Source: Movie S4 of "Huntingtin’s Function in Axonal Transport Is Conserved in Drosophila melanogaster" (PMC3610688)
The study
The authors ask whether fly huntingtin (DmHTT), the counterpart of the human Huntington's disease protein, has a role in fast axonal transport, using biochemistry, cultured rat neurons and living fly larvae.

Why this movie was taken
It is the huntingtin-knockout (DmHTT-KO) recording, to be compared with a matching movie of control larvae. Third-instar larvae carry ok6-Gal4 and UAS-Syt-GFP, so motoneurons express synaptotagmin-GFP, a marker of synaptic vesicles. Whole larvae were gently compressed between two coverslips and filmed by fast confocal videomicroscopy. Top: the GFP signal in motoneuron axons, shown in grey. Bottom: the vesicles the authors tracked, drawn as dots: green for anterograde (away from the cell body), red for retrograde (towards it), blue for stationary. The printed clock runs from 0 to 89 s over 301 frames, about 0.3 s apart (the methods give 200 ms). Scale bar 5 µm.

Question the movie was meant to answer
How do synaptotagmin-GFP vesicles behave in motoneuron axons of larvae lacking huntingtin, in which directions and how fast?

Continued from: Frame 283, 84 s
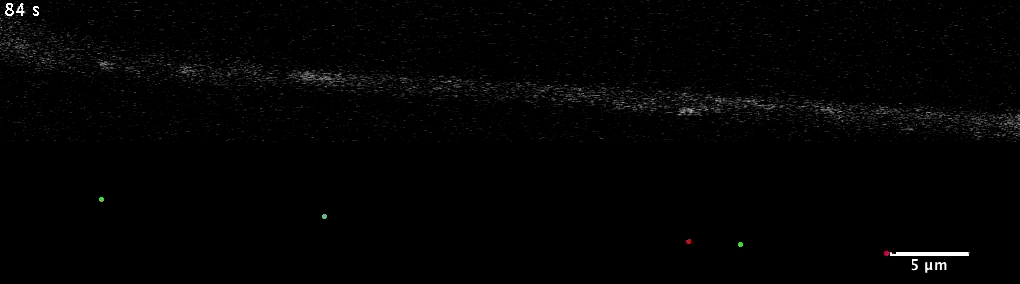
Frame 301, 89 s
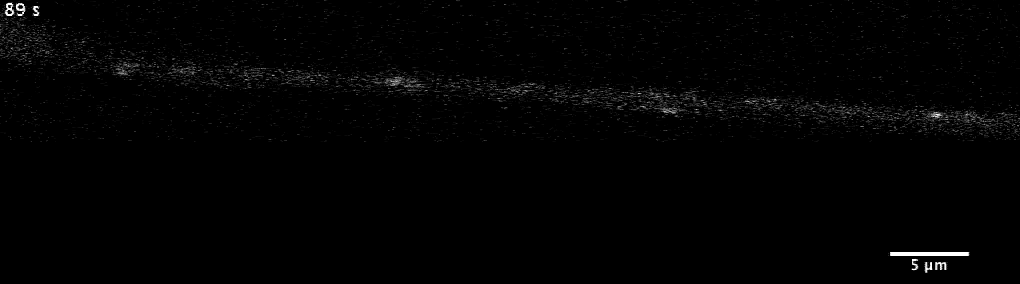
Dynein-driven carriers can move nearly as fast as kinesin-driven ones in this huntingtin-null axon. A bright vesicle enters from the synaptic side near 87 s and runs inward about 5 µm by 89 s at roughly 2 µm/s, closing on an outward vesicle without slowing. Another retrograde track speeds up from 1.4 to about 2.4 µm/s before ending, although its vesicle is faint. By contrast, the bright restarted vesicle still creeps inward at about 0.3 µm/s, so speed differs greatly among inward cargoes.

Outward, two vesicles hold about 2.9 and 2.3 µm/s, and a newly arrived bright one runs at roughly 1.7 µm/s. Cargo that had nearly stalled moves off again: the bright patch leaves its pause site at about 84-85 s, and from 86 s one vesicle pulls away from it at about 2.5 µm/s for some 8 µm while the rest slows to a creep. Kinesin has probably re-engaged on that vesicle, or a local obstacle has cleared. The authors' track lags behind the patch, so which vesicle it follows is uncertain.

All tracks end at 89 s while puncta remain visible, so transport hasn't stopped. Bidirectional transport persists to the end, but whether huntingtin loss slows it or makes pauses commoner needs the control movie.

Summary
Motoneurons supply distant synapses by hauling vesicles along axonal microtubules, outward on kinesins (probably Unc-104) and inward on dynein. This larva lacks huntingtin, a proposed scaffold between vesicles and motors, yet synaptotagmin-GFP vesicles travel both ways from the first seconds to 89 s. Outward vesicles mostly run long distances at 2-3 µm/s, one covering about 33 µm between 61 and 73 s; some slow to about 1 µm/s or less and then recover (8-12 s, 54-57 s), while another parks (21 s). Inward vesicles mostly creep, park and restart at 0.2-1.2 µm/s, with restarts at 8, 12, 27 and 78-80 s. Two inward vesicles pause and then appear to turn outward (38 and 44 s). From 41 to 52 s a bright cluster separates into individual carriers. Some inward runs are smooth or reach about 2 µm/s (30-38 s, 73-89 s). At 60-61 s the larva moves, probably a muscle twitch, and the axon briefly leaves focus; transport continues afterwards. The haze is dimmer by the end, probably from bleaching and focus rather than cargo loss.

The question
Partly answered. Without huntingtin, vesicles move in both directions: outward mostly at 2-3 µm/s (range about 0.3-3.7), inward mostly at 0.2-1.2 µm/s (up to about 2, perhaps 2.4), with frequent inward pauses. The clearest evidence is at 2-22 s, 30-52 s and 61-89 s; 60-61 s is confounded by movement. Huntingtin is therefore not strictly required for either direction. In the matching control movie, the tracked vesicles run outward at a median of 1.8 µm/s (2.4 here) and inward at 0.9 µm/s (0.6 here), and inward points are 12% of the moving ones (52% here). Slower, commoner inward movement would fit a huntingtin effect, and outward slowing is not evident, but this is one larva of each kind with selected vesicles, so neither difference is established. At the stated 200 ms interval all speeds would be 1.5 times higher. Some tracks do not match visible puncta, and some clear vesicles are untracked.

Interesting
1. Parked vesicles restart, sometimes before any oncoming vesicle reaches them (55 s, 78-80 s). This could mean dynein re-engages, a tether releases, or a vesicle transfers to a new microtubule; in worm motoneurons most such pauses occur at microtubule ends (PMC7873188). The restarts are fairly certain, their cause is not. Image microtubule ends or mitochondria alongside the vesicles, and reduce dynein.

2. Inward vesicles pause and then appear to run outward (38 s at 2 µm/s, 44 s at 0.7 µm/s), so one vesicle may carry both motors and switch between them without huntingtin. I am moderately sure of the turns, since an overlapping vesicle could take over. Dynein and kinesin-3 alone can produce reversals in vitro (PMC10662051). Label single axons sparsely, photoactivate individual vesicles and compare reversal rates with controls.

3. Outward vesicles differ in pace: one at about 3.3 µm/s overtakes another at 1 µm/s (47 s), then drops to 2.3 µm/s as a fainter one pulls ahead. Motor type, motor number or opposing dynein could differ. The speed differences are fairly secure, the cause a guess. Track tagged Unc-104 and kinesin-1 with cargo, and repeat in larvae with reduced Unc-104.

